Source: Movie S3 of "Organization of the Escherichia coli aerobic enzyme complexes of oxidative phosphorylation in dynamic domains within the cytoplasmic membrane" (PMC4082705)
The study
The authors fuse fluorescent proteins to the aerobic oxidative phosphorylation enzyme complexes of Escherichia coli, at their own chromosomal genes to avoid overproduction, and use fluorescence microscopy to ask how each complex is arranged and behaves in the cytoplasmic membrane of living cells.

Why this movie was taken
It is one of a set of live streams, one tagged complex per strain, taken by TIRF microscopy, which mainly excites fluorescence close to the coverslip. The strain is probably BW25113 cyoA-mcherry, in which mCherry on the periplasmic side marks the cytochrome bo3 terminal oxidase; a different strain from the set (such as mcherry-sdhC, complex II) cannot be ruled out. Cells were grown in minimal medium at 30°C. Single grayscale panel, 31 by 45 pixels, 300 frames; brighter means more signal from the tagged complex. The contrast was optimised for signal to noise. No drug treatment is mentioned. Frame interval, total time and scale are not given.

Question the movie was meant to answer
How is the tagged complex distributed in the membrane of a living cell, and does that distribution change or stay the same over time?

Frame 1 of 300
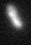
A single *Escherichia coli* cell is respiring through enzymes embedded in its cytoplasmic membrane, and one of these, probably the terminal oxidase cytochrome bo3, carries mCherry on the CyoA subunit. From other work, dehydrogenases such as complex I and complex II pass electrons to ubiquinone, which diffuses through the lipid as ubiquinol. Cytochrome bo3 oxidises the ubiquinol, reduces oxygen to water and pumps protons outward, and ATP synthase uses the resulting proton motive force. Because quinone links the enzymes, their spacing and mobility could affect electron transfer; the movie asks whether the oxidase is evenly spread or gathered in domains, and whether those domains move.

At the start, the oxidase occupies membrane along the whole rod but is unevenly concentrated: one dense patch lies on one flank toward the dimmer pole, and a longer one extends from past mid-cell toward the opposite pole, with weaker signal between and around them. Each patch probably contains many complexes, since at this resolution neighbours blur together. The dimmer pole may hold fewer complexes, or may simply curve or tilt away from the coverslip, where TIRF excites less. One frame cannot tell lasting domains from a momentary crowding of diffusing complexes.

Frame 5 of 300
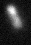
The oxidase is redistributing within the membrane while the cell keeps its position and rod shape. The dense region that extended past mid-cell weakens, and concentration builds in the other half over successive frames until the formerly dimmer pole carries the strongest patch. That pole therefore was not permanently poor in oxidase or fixed out of reach of the TIRF field.

The patches do not simply slide as fixed units: they merge into a streak, separate again, and a small patch near the opposite pole appears and is lost within a frame or so. This suggests mobile complexes or small clusters diffusing sideways through the lipid, crowding and dispersing, with some probably passing around the flank beyond TIRF reach. Oxidase still lines the depleted half, so the pool is only partly gathered.

Bleaching alone would not shift the peak this way. Rocking of the cell toward the coverslip at one pole could contribute, though it explains the transient small patch poorly.

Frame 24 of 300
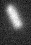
The oxidase does not stay gathered at one pole: its dense patches exchange between the two halves of the cell, then give way to an almost even spread. The strong polar patch first gives way to one nearer mid-cell, then a compact patch dominates near the opposite pole while the first half dims. Concentration soon returns to both ends, then mainly to the original pole, before enzyme lines the whole rod with only slight peaks. The build-up in the last note was therefore a passing state.

Such reversals fit mobile clusters diffusing in the membrane, probably moving in and out of the TIRF-lit face, better than anchored domains. Whether the same cluster returns cannot be told. The final evenness could mean that patches dispersed or that a bright one left the lit face, and the rod is about a tenth wider by then, so slight defocus may also smooth it. Each frame is scaled to its own brightest point, so brightness can be compared only within a frame. Relative to background noise, however, the whole-cell signal has fallen by roughly a quarter to a third since frame 5, so bleaching is probably under way. Rocking could favour alternate ends, but accounts less well for the compact patch.

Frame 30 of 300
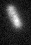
The oxidase pool gathers again from its nearly even spread, first into a concentration in each half of the cell, then with its sharpest peak in one half. The paired state lasts about four frames, with less enzyme between. One gathering shifts from near its pole toward mid-cell and changes outline, while the other stays in the same half but repeatedly broadens and tightens. By the end the first half has dimmed, though still lined with oxidase, and the dense patch in the other reaches back toward mid-cell. The two halves still carry almost equal total signal, so this is mainly local gathering rather than transfer of the pool.

This fits clusters that are mobile yet hold together for a few frames. Complexes may have crossed mid-cell to join the remaining patch, or dispersed or left the lit face; the frames cannot decide. The mid-cell gap fills again, so it is probably not a division site. A simple tilt would not readily produce two separated peaks. Noise recedes as the peak sharpens, so part of the earlier loss of contrast reflected spreading, but the whole-cell signal relative to noise does not recover, as expected if some mCherry has bleached.

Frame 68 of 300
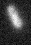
The oxidase keeps cycling between gathered and spread states, but one half now holds the larger share almost throughout. The depleted half first regains a patch, giving both halves a concentration, then dims again as one dense patch dominates the other half and next appears closer to its pole. The paired arrangement returns, and finally the pool spreads along most of the rod, with mild enrichment from mid-cell into the previously favoured half.

That half outshines the other in nearly nine frames out of ten, including the final spread, so exchange is less even than the earlier swings suggested. It may hold more clusters for a time, or lie slightly closer to the coverslip. Within it, no patch settles: peaks change position and outline, and because the intervals exceed the few frames a patch tends to last, successive peaks may be different clusters.

Mid-cell briefly looks thin, then becomes one of the densest regions, so mobile complexes are likelier than a forming septum. The whole-cell signal falls by about another quarter relative to noise while the rod stays equally sharp, which points to bleaching, yet oxidase still lines the whole rod.

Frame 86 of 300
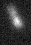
The oxidase stops being nearly even and, apart from one frame, gathers again in the half that was already favoured. That frame comes first: the opposite half briefly holds the brightest patch, near its pole. Two frames later a strong patch in the favoured half stands apart from a weak one in the other. The other half then regains enzyme until the two concentrations are nearly matched, before it spreads out and dims. Finally, one compact patch dominates, now centred slightly farther from its pole.

This persistence strengthens the case for a lasting bias, from more clusters or closer coverslip contact. The patch still changes outline and position, and the lead can be lost for a frame, so it is probably a shifting group of mobile complexes rather than an anchored domain. Contrast is set frame by frame, so the other half may look more depleted than it is beside a brighter peak; a cluster entering the lit face could do this without enzyme crossing mid-cell. The mid-cell gap again closes, arguing against a septum.

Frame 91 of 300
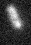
The oxidase leaves its single dominant patch and again occupies both halves of the cell, ending as a nearly continuous lining. Most of the recovery in the dim half takes one frame, while the favoured half's patch shifts toward its pole. So abrupt a change suggests that much of the earlier depletion was only relative: an unusually dense cluster probably dispersed or left the lit face, unmasking enzyme already there, though rapid arrival of complexes is also possible.

The two halves then rearrange differently. In the recovering half, enzyme forms a compact patch near the pole, weakens, tightens again and finally spreads toward mid-cell. In the other, it stretches toward mid-cell and loosens before regathering near its pole. For about a frame the recovering half holds the sharper peak, so the bias is real but loose. Because both halves stay well populated while their patches change shape, local movement of clusters explains this better than rocking of the whole cell. Mid-cell fills again by the end.

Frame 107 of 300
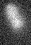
The oxidase gathers once more in the favoured half and then spreads to a nearly even lining, but part of this last spread is probably optical. Enzyme first forms a narrow streak linking the two halves. The favoured half then takes the dominant patch, which widens across the rod instead of staying compact, while the other half looks dim. That half recovers as the patch loosens, and a weaker patch regathers briefly before the signal evens out. Throughout, the favoured half keeps the larger share.

Meanwhile the whole cell image broadens by about half within some seven frames and its edges soften. A rod cannot plausibly thicken this quickly in both halves. The total signal stays nearly constant relative to noise while the image widens, so a shift of focus is likelier than the cell lifting away from the TIRF field, which should dim it, or than bleaching. The growing speckle mostly reflects the same light spread over a wider area. The repeated early rearrangement still supports mobile clusters; the final evenness is weaker evidence that they dispersed.

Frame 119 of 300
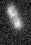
The oxidase is again resolved into a concentration in each half of the cell, after a blurred stretch that says little about the membrane. The cell image first softens further until the rod outline is nearly lost in noise, then narrows and sharpens again in the same position and orientation. This reversal confirms that the even lining in the last note was largely optical, from focus drift or a brief lift off the coverslip. The recovered contrast also rules out bleaching as the main cause of that fading.

Once the rod is sharp enough to read, the enzyme still rearranges. Two broad concentrations give way to a streak along one flank of one half, while the other half looks diffuse; a compact patch then stands out near that half's pole. Improving focus probably sharpens these patches, but the uneven change between halves also fits mobile clusters. Whether they are the clusters seen before the blur cannot be told. Mid-cell stays lined with oxidase, though more weakly.

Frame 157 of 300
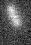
The oxidase keeps redistributing, and over this stretch the balance tips to the half that had been the poorer one. The compact patch near one pole gives way to a dense region around mid-cell, set off from a weaker patch in the opposite half. Within a few frames that opposite half takes the lead and then holds more signal in about four frames out of five, although paired and mid-cell peaks interrupt it. At the end enzyme forms a nearly continuous lining with only mild peaks, still slightly stronger in the newly favoured half. The thin zone between patches first lies near mid-cell, later shifts and fills, so it marks a gap between mobile groups of complexes rather than a septum.

The new bias could mean that more clusters have accumulated there. It follows the focus excursion closely, however, so a small change in how the rod lies on the coverslip is a real alternative for this slow component; the quick peaks at mid-cell and in both halves fit tilt poorly. The whole-cell signal falls by roughly another quarter relative to noise without any repeat of the blur, so bleaching probably dominates the loss. The smallest late spots may be noise, but the broad shifts far exceed it.

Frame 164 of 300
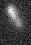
The oxidase deepens the bias toward the newly favoured half, which leads in every frame here and reaches its clearest concentration near that pole in the last one. It gets there unevenly: two concentrations first separate across a thinner mid-cell, then the second half turns diffuse. A narrow streak next links the halves through mid-cell, and the enzyme loosens again before concentrating between mid-cell and the pole. The final patch tapers toward mid-cell, while weaker enzyme still lines the other half to its pole. The favoured half is then about 1.7 times as bright as the other, the most lopsided state so far.

The last two steps take about a frame each, so clusters are probably moving locally or entering the lit face rather than the whole pool migrating. The streak follows the rod's midline, as expected if TIRF mainly shows the membrane facing the coverslip.

The rod also narrows slightly and noise recedes in the last frame. The whole-cell signal relative to noise is no higher than at the last note, so the clearer view comes from a sharper peak and slightly better focus, not from regained fluorescence. Better focus would not by itself favour one half; a slight tilt could.

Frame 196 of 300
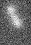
The oxidase pool swings from one half of the cell to the other within a single frame, then alternates between mid-cell and the two ends. The previously favoured half keeps its patch for three frames; in the next, a compact, dense patch occupies the opposite half, which had been only weakly lined, and lasts about two frames. Enzyme next peaks around mid-cell, separates toward both halves and forms a streak through mid-cell again. The previously favoured half then regains the lead for about nine frames, after which the opposite half shows a compact patch for just one frame.

So abrupt a reversal is unlikely to be the whole pool crossing the cell. Clusters probably gather locally or enter and leave the lit face. The alternation also weighs against simple rocking: tilting a rigid rod could favour one end, but would not readily make its middle densest and then thinnest.

At the end, enzyme lines both halves, with a weaker middle and a slight peak in the half that had just held the compact patch. Noise stands out as that patch disperses, because the peak is lower, while bleaching continues underneath; the tiny flank spots may be noise.

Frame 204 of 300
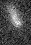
The oxidase spreads back into the previously favoured half, stays nearly balanced for several frames, and ends concentrated in the opposite half. The first shift takes one frame and leaves the opposite end only thinly lined. A patch then reappears there while a streak still runs from the other half toward mid-cell, and the two concentrations separate across a weaker middle. Until then the previously favoured half carries as much signal or slightly more. Only in the last frame does enzyme become clearly denser from mid-cell toward the opposite pole, while the other end fades without emptying.

The middle refills within a few frames, so it again looks like a gap between mobile groups, not a septum. Clusters probably rearrange locally and enter or leave the lit face; these frames do not show one patch travelling the length of the rod. The final end-to-end gradient alone could come from a slight tilt, but the preceding paired state fits tilt poorly. Fine speckles within the patches are close to the noise and should not be counted as separate clusters.

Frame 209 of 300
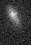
The oxidase pool leaves the recently favoured pole and, within five frames, regathers just beyond mid-cell in the other half. The polar concentration first shares the membrane with a separate patch at mid-cell, then enzyme spreads more evenly along the rod, already somewhat richer in the middle. It next becomes densest around mid-cell while both ends weaken, so that the lit rod looks about a sixth shorter, and finally centres slightly into the opposite half, leaving a thinner tail toward the pole it left.

Because these frames are consecutive, the peak's shift is more gradual than many earlier swings. Some complexes may therefore have diffused along the membrane, but the broad intermediate state hides any single patch, so dispersal followed by new clustering, or exchange with membrane outside TIRF reach, fits as well. The cell itself cannot have shortened so fast; its poles either hold little tagged enzyme or lie out of the lit zone. A simple tilt poorly explains a mid-cell peak with both ends dim, though a rod touching the coverslip only at its middle could contribute.

The tight spot in the final patch could be a small cluster or noise, since it stands out in one frame only.

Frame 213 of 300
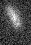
The oxidase stays enriched around mid-cell throughout this interval while the rest of the pool shifts around it. Enzyme first reappears near the pole where only a thin tail remained, then lines more of the rod, though still densest in its middle. One frame later a compact patch forms at mid-cell and both ends dim, the most centred state so far. Finally, that patch stretches into a streak along the midline, with a smaller concentration near the recovering pole and diffuse enzyme in the other half.

The tail's one-frame recovery supports the suspicion that its depletion was partly relative to a brighter peak. The compact spot itself lasts one frame, but the mid-cell enrichment around it has now lasted about nine frames, longer than most patches. It is probably a group of mobile clusters that lingers while its members crowd and loosen; the middle of the rod lying closest to the coverslip is an alternative. An anchored domain is less likely, because the peak's position and outline still change. The beads within the streak are close to noise and cannot be counted as clusters.

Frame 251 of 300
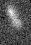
The oxidase pool leaves mid-cell and splits into two groups, one in each half, with the lead passing between them. The half that was diffuse first gains a patch, mid-cell is briefly rich again, and a continuous streak then fills the rod. The opposite half next gathers a strong patch and, after a short balance, holds the densest one again while the middle becomes the thinnest of the movie so far. The lead then returns to the first half, initially near its pole and finally as a short streak nearer mid-cell, while the other half stays broadly lined.

The thin middle lasts about nine frames, longer than earlier gaps, then partly refills. The lit rod is dimmer there but not clearly narrower, and enzyme filled that zone shortly before, so a gap between mobile groups is likelier than a septum, though early constriction cannot be excluded. A dense middle followed by an empty one is hard to obtain from tilt.

No site keeps its patch, which still fits mobile clusters exchanging along the membrane and with membrane beyond TIRF reach; returning patches may be different clusters. The rod still stands clear of the noise, but only modestly, after a steady loss that fits bleaching.

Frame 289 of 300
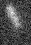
The oxidase pool goes through another round of gathering and exchange, with the originally favoured half ahead in about four frames out of five. The short streak there gives way to one along the midline at mid-cell. Enzyme then splits between the halves across a thin middle and regathers as a compact patch in the favoured half. The opposite pole takes the lead only briefly, most clearly with a compact patch that lasts one frame. In the very next frame the peak lies back between mid-cell and the favoured pole, one of the fastest reversals here. The interval ends with a continuous lining from pole to pole, still about a third brighter in the favoured half.

Mid-cell fills more than once, and the rod is not pinched there at the end, so the earlier thin middle was probably a gap between mobile groups, not early constriction. A one-frame reversal is too abrupt to read as the pool crossing the cell; clusters dispersing, regathering or changing their place relative to the lit face are likelier. The ring-like texture in the final peak is close to noise. The signal is weak, but the shifts between halves remain well above what noise would give, so the oxidase is still unevenly distributed and mobile.

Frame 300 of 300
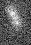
The oxidase makes one more swing between the halves, and the movie ends with its membrane distribution still changing. The lead leaves the half favoured at the last note within about three frames, as a streak and then a patch form from mid-cell into the opposite half. For the next four frames the two halves carry similar totals across a thin middle, with the tighter patch in the opposite half. Mid-cell then refills, enzyme lines the rod from pole to pole, and it finally gathers between mid-cell and the originally favoured pole, leaving a small spot in the other half.

The thin middle fills again, so it too was probably a gap between mobile groups. The small final spot may be noise, because over the movie the whole-cell signal has fallen about sixfold relative to noise, mostly in a smooth decline as expected from bleaching.

Over the whole movie, patches form, disperse and exchange without a lasting site, by amounts several times larger than noise alone would give. This fits mobile complexes or clusters better than anchored domains. Whether lasting clusters are needed, or chance crowding of independently diffusing complexes is enough, stays open. Without a time scale their diffusion rate is unknown, and the movie does not test whether this mobility affects electron transfer.

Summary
E. coli* respires through enzymes in its cytoplasmic membrane. From other work, dehydrogenases reduce ubiquinone, and cytochrome bo3 oxidises the ubiquinol, reduces oxygen to water and helps build the proton motive force that drives ATP synthase. Here the tagged complex is very probably bo3. At frame 1 it lines the rod unevenly, densest on one flank and from mid-cell toward one pole. By frame 5 the peak has changed halves, and by frame 24 the lining is nearly even. Gathering, pairing and spreading then recur within a slower change of balance: one half leads in almost every frame from about 33 to 105, the other in most frames from about 126 to 167, and later the lead changes more often. Around frames 95-118 a reversible blur, probably defocus, hides the arrangement. The complex is densest around mid-cell at frames 207-213, then splits into two groups with a thin middle at 239-247; at frame 300 it lies mainly between mid-cell and one pole. Signal falls about sixfold relative to noise, mostly smoothly, as bleaching would produce. Real times are unknown.

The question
The movie answers this partly. The complex occupies membrane along the whole cell but is unevenly concentrated, and its distribution changes, with no patch keeping its place. Frame 1 shows the unevenness best; frames 1-5, 24-30, 167-168 and 204-213 show rearrangement, including a mid-cell peak with both ends dim, which tilt explains poorly. The shifts between halves are several times larger than noise alone would give. This favours mobile complexes or clusters over fixed domains. However, it is one small cell, each frame is scaled to its own brightness, and focus and bleaching change. The fine beads at frames 157 and 300 cannot be counted as clusters. Cluster size, number and diffusion rate remain unresolved, as does whether complexes cross the cell or leave the TIRF field. In a companion bleaching movie, probably of the same strain, the bleached half still evens out only over tens of frames; if its frame interval is similar, one-frame swings here are not the whole pool crossing the cell.

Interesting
First, the dense region can reverse between halves in one frame (167-168, 285-286). A few large clusters could dominate the signal, or complexes could exchange with membrane beyond TIRF reach. Frame-to-frame swings also nearly double as the signal bleaches, as expected if ever fewer fluorescent complexes moved independently, so chance crowding may explain part of the patchiness. I am confident the shifts exceed noise, but not of the route or of stable clusters. Sparse photoactivatable labelling with single-particle tracking, compared with fixed cells and simulated independent diffusion, would test it.

Second, a thinner zone at mid-cell opens and refills repeatedly (frames 11, 122, 239-247, 294-297). It is probably a chance gap between mobile groups; early division is unlikely but not excluded. Co-imaging FtsZ and a uniform membrane dye would separate these.

Third, the slow bias favours one half for about 70 frames, then the other for about 40, with the reversal just after the focus excursion. This could reflect slow exchange of complexes between the halves, a pole-age or lipid preference, or a change in coverslip contact. My confidence is low, and the timing makes contact a serious alternative. Many cells with known old poles, imaged with a membrane reference and a cardiolipin-deficient mutant, could test it.

